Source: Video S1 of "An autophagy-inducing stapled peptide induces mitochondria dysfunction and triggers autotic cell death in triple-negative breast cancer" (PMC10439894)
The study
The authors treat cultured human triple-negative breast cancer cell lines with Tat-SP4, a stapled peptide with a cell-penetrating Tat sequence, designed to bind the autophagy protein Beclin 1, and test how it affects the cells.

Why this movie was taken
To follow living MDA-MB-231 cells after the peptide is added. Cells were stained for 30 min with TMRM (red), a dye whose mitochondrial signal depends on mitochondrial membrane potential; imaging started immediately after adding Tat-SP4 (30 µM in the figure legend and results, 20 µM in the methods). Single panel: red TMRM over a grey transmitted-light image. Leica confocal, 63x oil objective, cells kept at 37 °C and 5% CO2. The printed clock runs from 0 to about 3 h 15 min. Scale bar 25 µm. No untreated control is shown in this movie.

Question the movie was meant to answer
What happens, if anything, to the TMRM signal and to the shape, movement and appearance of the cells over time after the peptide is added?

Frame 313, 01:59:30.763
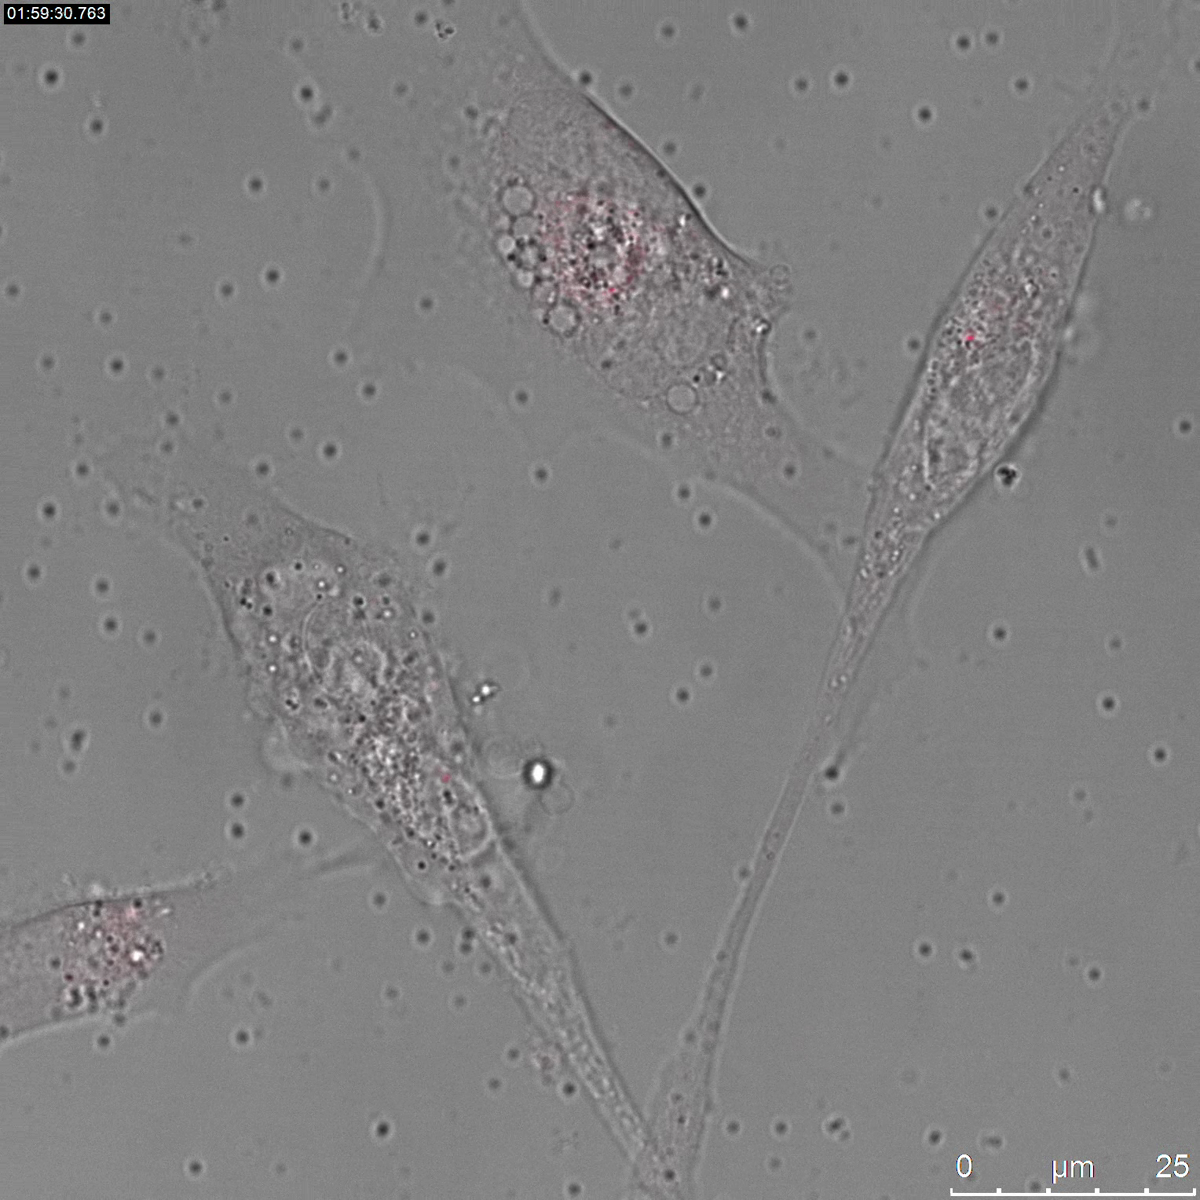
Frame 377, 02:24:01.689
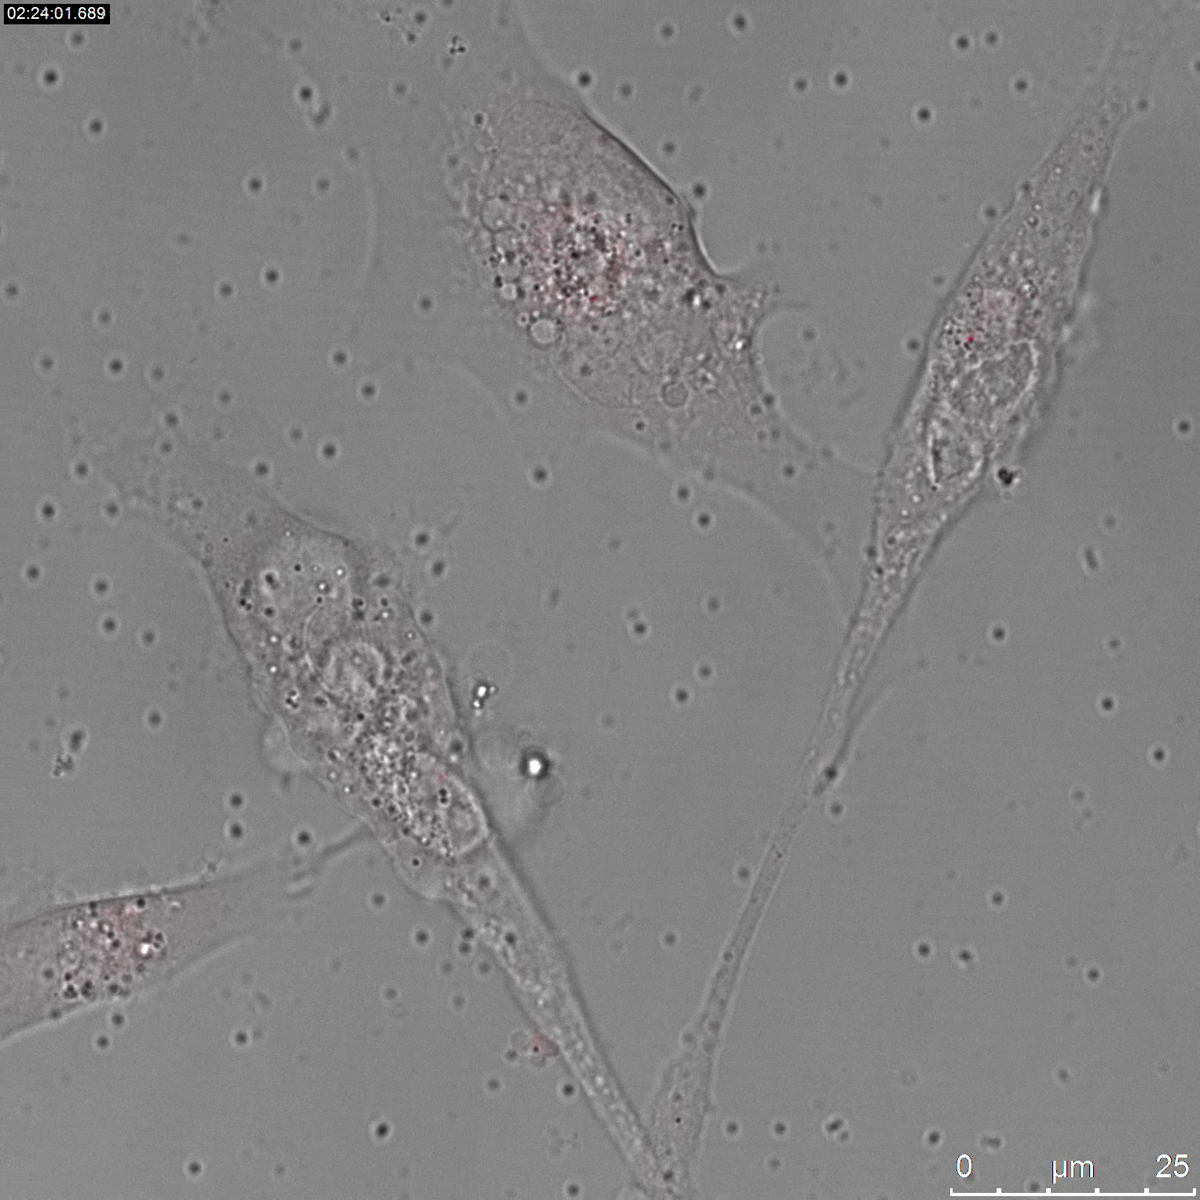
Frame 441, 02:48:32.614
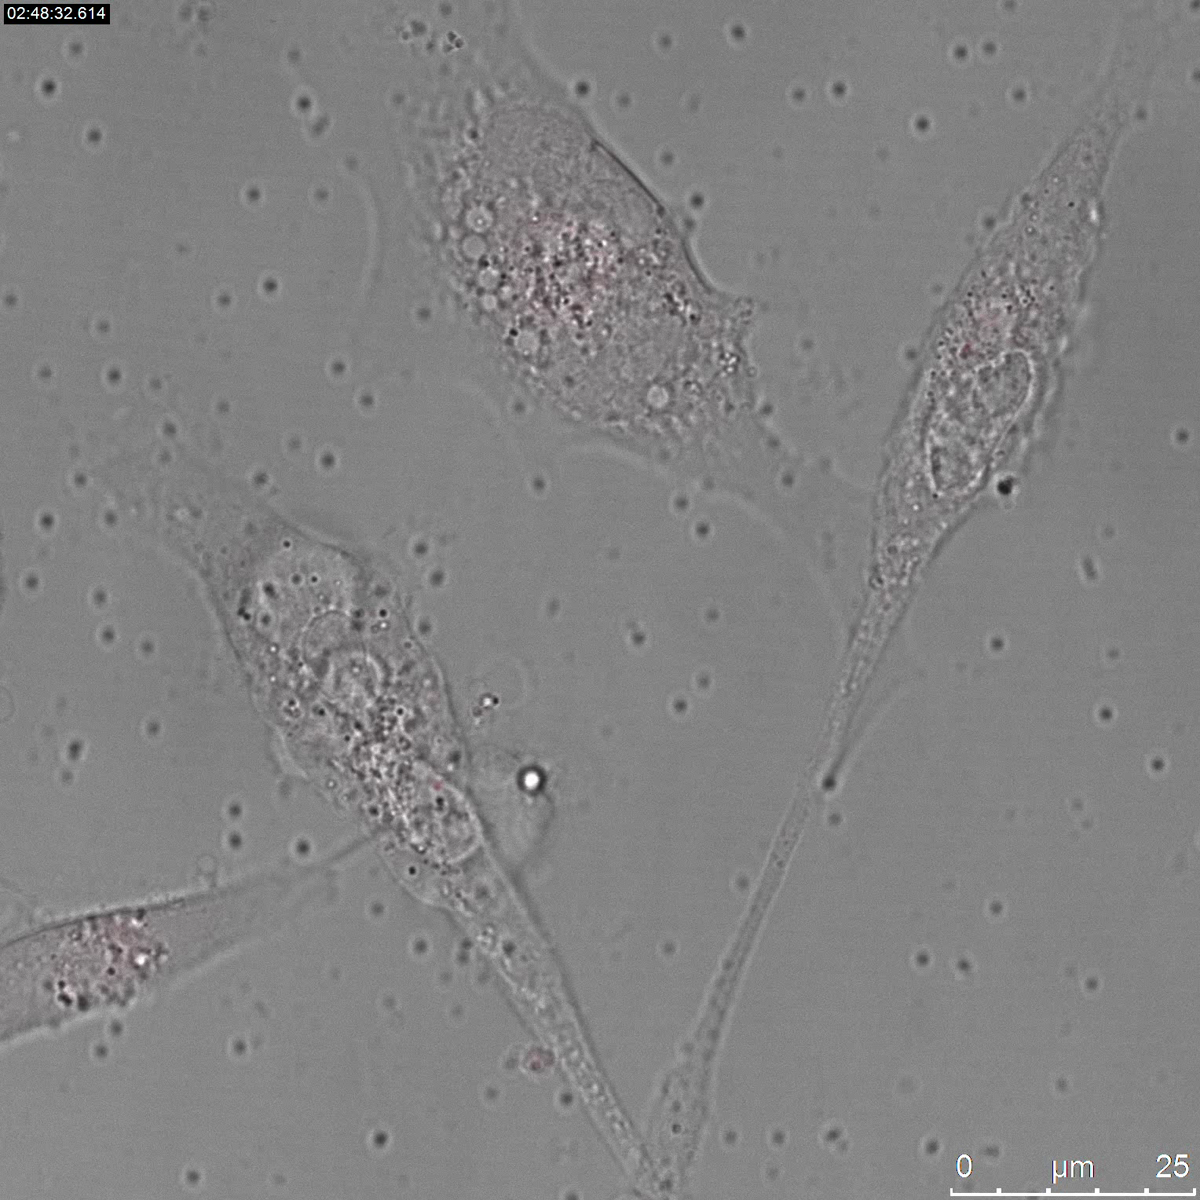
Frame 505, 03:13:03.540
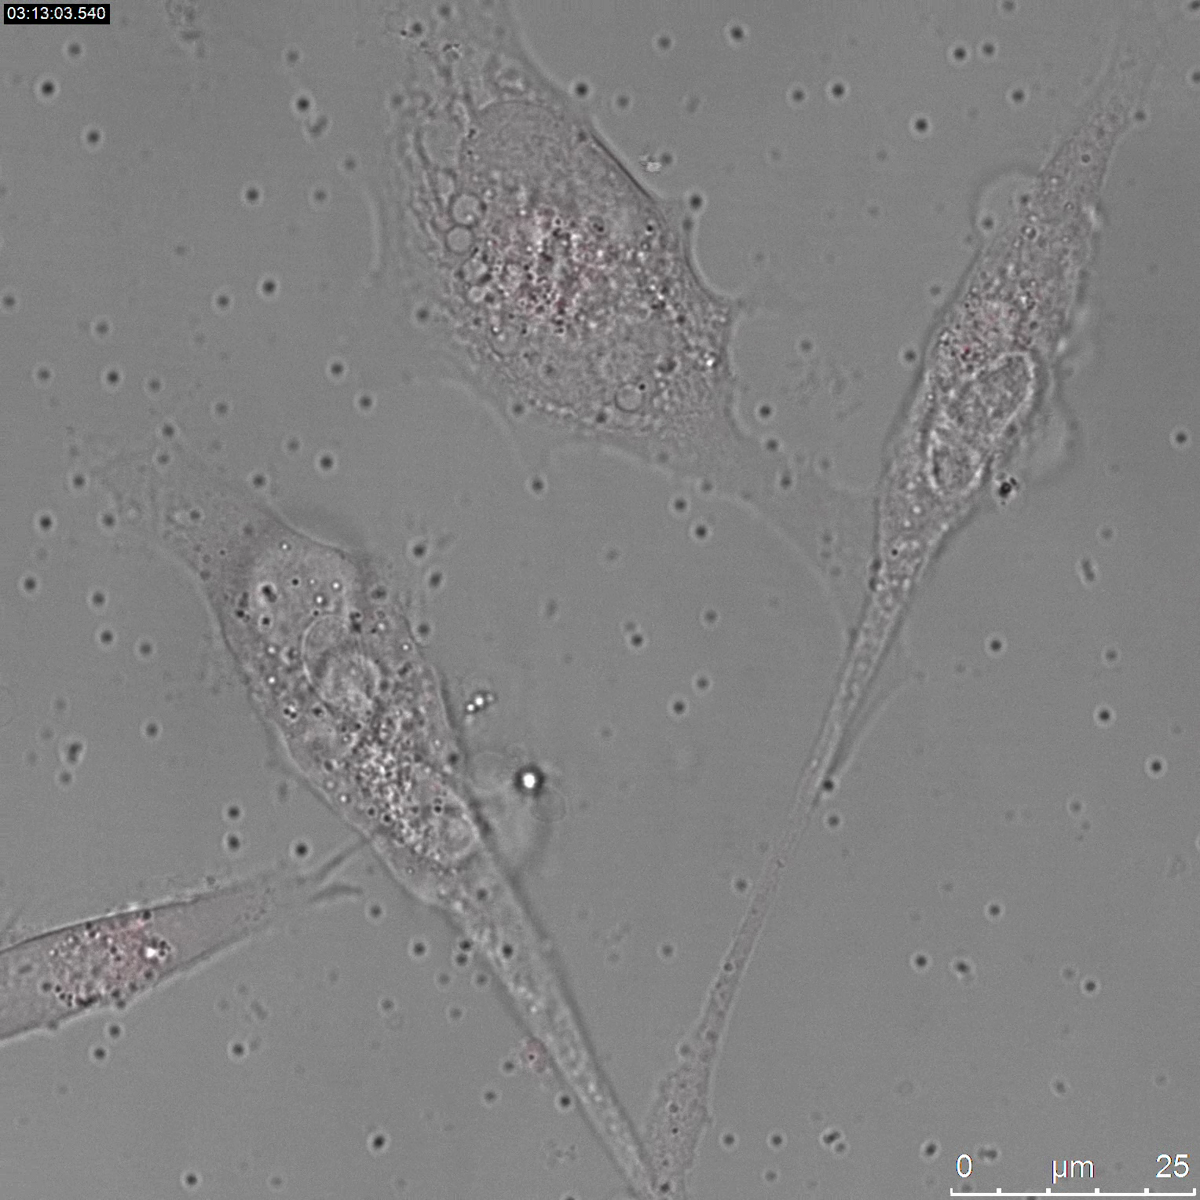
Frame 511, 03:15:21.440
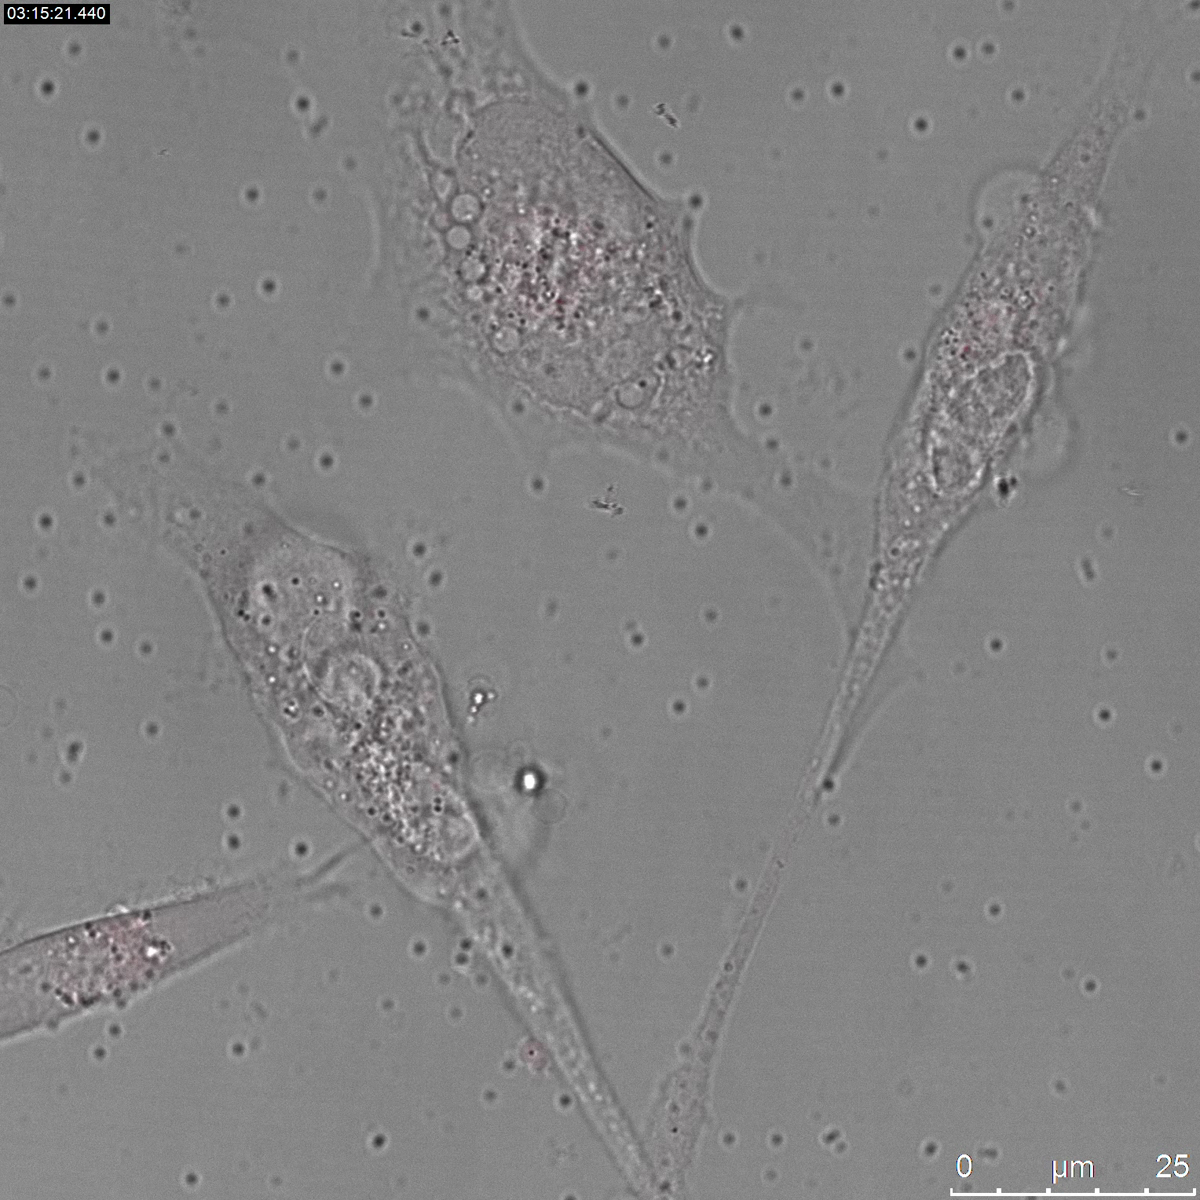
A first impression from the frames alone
Both spindle nuclei gain lasting bright, folded rims, but no comparable folding is seen in the broad cell. Frames: from about 1 h 40 min the faint nuclear ovals of both spindles gain a sharp refractile rim. The adjacent spindle's nucleus becomes two-lobed with an inner cleft and stays so for over an hour through focus changes. The broad cell, last to lose TMRM, shows no similar rim. Knowledge: convoluted nuclear membranes and later perinuclear ballooning are described in autosis, but nuclei also wrinkle when they lose volume or spreading tension relaxes. Inference: either the perinuclear space is widening or the nucleus is shrinking within a slack envelope. The cell difference suggests a stage after depolarisation rather than a common optical effect.

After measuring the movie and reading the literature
Nuclear outlines sharpen as dying cells' edges fade
In two of three fully visible cancer cells dying under the Tat-SP4 peptide, parts of the nuclear outline become bright and lobed or capped more than an hour after mitochondria lose their charge, around the time the cell edge fades and blebs form, while the third cell shows only faint outlines.

The tests that would settle the cause cannot be run: there is no leakage dye, membrane label, z-stack or untreated movie. One test also went against my first reading: cell-edge fading does not clearly precede nuclear sharpening in both cells.

What is seen is a late change in nuclear outline in two of three full cells. In the adjacent spindle, contrast nearly doubles at the top and top right of the nucleus, but barely changes at the right and mid left. From about 2 h 25 min it is clearly two-lobed, and stays so. In the far spindle three of four rim points rise, and a curved cap appears in the lower nucleus from about 104 min. Fixed particles on the glass stay level, so global focus or scaling is not the reason. However, patches of cytoplasm and nuclear interior also rise or fall, so the change is not confined to the rim.

The claimed difference from the broad cell must be softened. It shows no fold by eye, but two poorly tracked rim points also rise, from 14-18 to 25-28, still fainter than the spindles' sharpened rims. It lost mitochondrial dye at 62 min, against 15 and 24 min in the spindles. Three cells suggest a stage, no more.

Edges fade at 87-118 min in the adjacent cell, with rims at 116-153 min; in the far cell edge and rims change together, about 99-116 min, while a bleb fills. I favour a leaky, blebbing cell whose thinning cytosol makes the nucleus stand out, at 55%. Leak and dilution are inferred. Shrinkage is unlikely in the adjacent nucleus: projected area +6%, length -4%. The far nucleus was not measured. Its cap beside a smooth compartment resembles the concavity and balloon of autosis, but one unlabelled plane cannot show which membranes are involved.

The source reports leakage, denies rapid nuclear shrinkage and finds normal nuclei by electron microscopy at 1 h, before this change. Figure 5a at 140 min contains the lobed outline, unmentioned, and crops out the far cell. Figures 4 and 6 and the supplement's text do not address it. Convoluted and indented nuclei after Beclin 1 peptides are known. What is left as new is the live timing in two cells.

Next: leakage dye with envelope and ER-lumen labels in z-stacks, and electron microscopy at 2-3 h with and without digoxin, beside untreated cells.

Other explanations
1. Autosis-type envelope change, convolution or a wider perinuclear space (about 20%). For: far-cell cap beside a smooth round compartment (1 of 3 cells) resembles the published concavity beside a balloon (PMC4326571); digoxin partly rescues bulk viability (Figure 4e). Against: no membrane label; no obvious balloon in the adjacent cell; no shrinkage there. The 1 h electron microscopy shows normal nuclei but precedes the change.
2. Nucleus shrinking in a slack envelope (about 5%). Against: area +6% in the adjacent cell; the far nucleus was not measured.
3. Optical: local change in cell height or focus (about 10%). Against: fixed objects level, and two cells change at different times. For: patchy contrast changes, rises and falls, across cytoplasm. Not excluded within a cell.
4. Wrinkling or pre-existing lobes exposed by lost cell tension (about 10%). For: faint outline of the lobes before the change and softening edges. No contracting control.

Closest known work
Nearest opened: PMC4326571, autosis review: convoluted nuclear membrane early, then nuclear shrinkage with a focal concavity beside a balloon. Same: lobed or indented nuclei in attached cells after a Beclin 1 peptide. Different: membrane separation is established there, not here; no shrinkage in the nucleus measured here.
PMC11127954 (opened): neurons with Tat-BECN1; convoluted nuclei, then ballooning with concavity and loss of membrane integrity, rising from 3 to 6 h. Different cells, peptide and method.
PMC10120328 (opened): same phase sequence.
PMC10439894 (source, opened): leakage stated; outline visible in 5a, unmentioned.
PMC9913477, PMC12736451 (opened): Tat-SP4 in other cancers; no nuclear shape result in passages searched.
PMC6541658 (opened): autosis peptides in T cells; no nuclear result in passages found.
PMC11174527 (opened): label-free cell-death imaging; general only.
PMC3513597 (abstract only): oncosis, blebbing, rupture.
PMC3870705 (original autosis paper) unavailable.
Left as new: only the live timing of late nuclear outline change in 2 cells under Tat-SP4.

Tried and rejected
Edge loss leading rim sharpening in both cells: rejected after adding edge segments and rim points; partial in the adjacent cell, absent in the far cell. Adjacent nuclear shrinkage, suggested by kymographs: rejected, both sides shift together. A clean broad-cell negative: withdrawn; first tracking failed, larger patches show a weak rise. The broad nucleus's top point could not be tracked. Local decorrelation not used, because of jumps near 84 and 170 min. No paper on rim sharpening during leakage found.

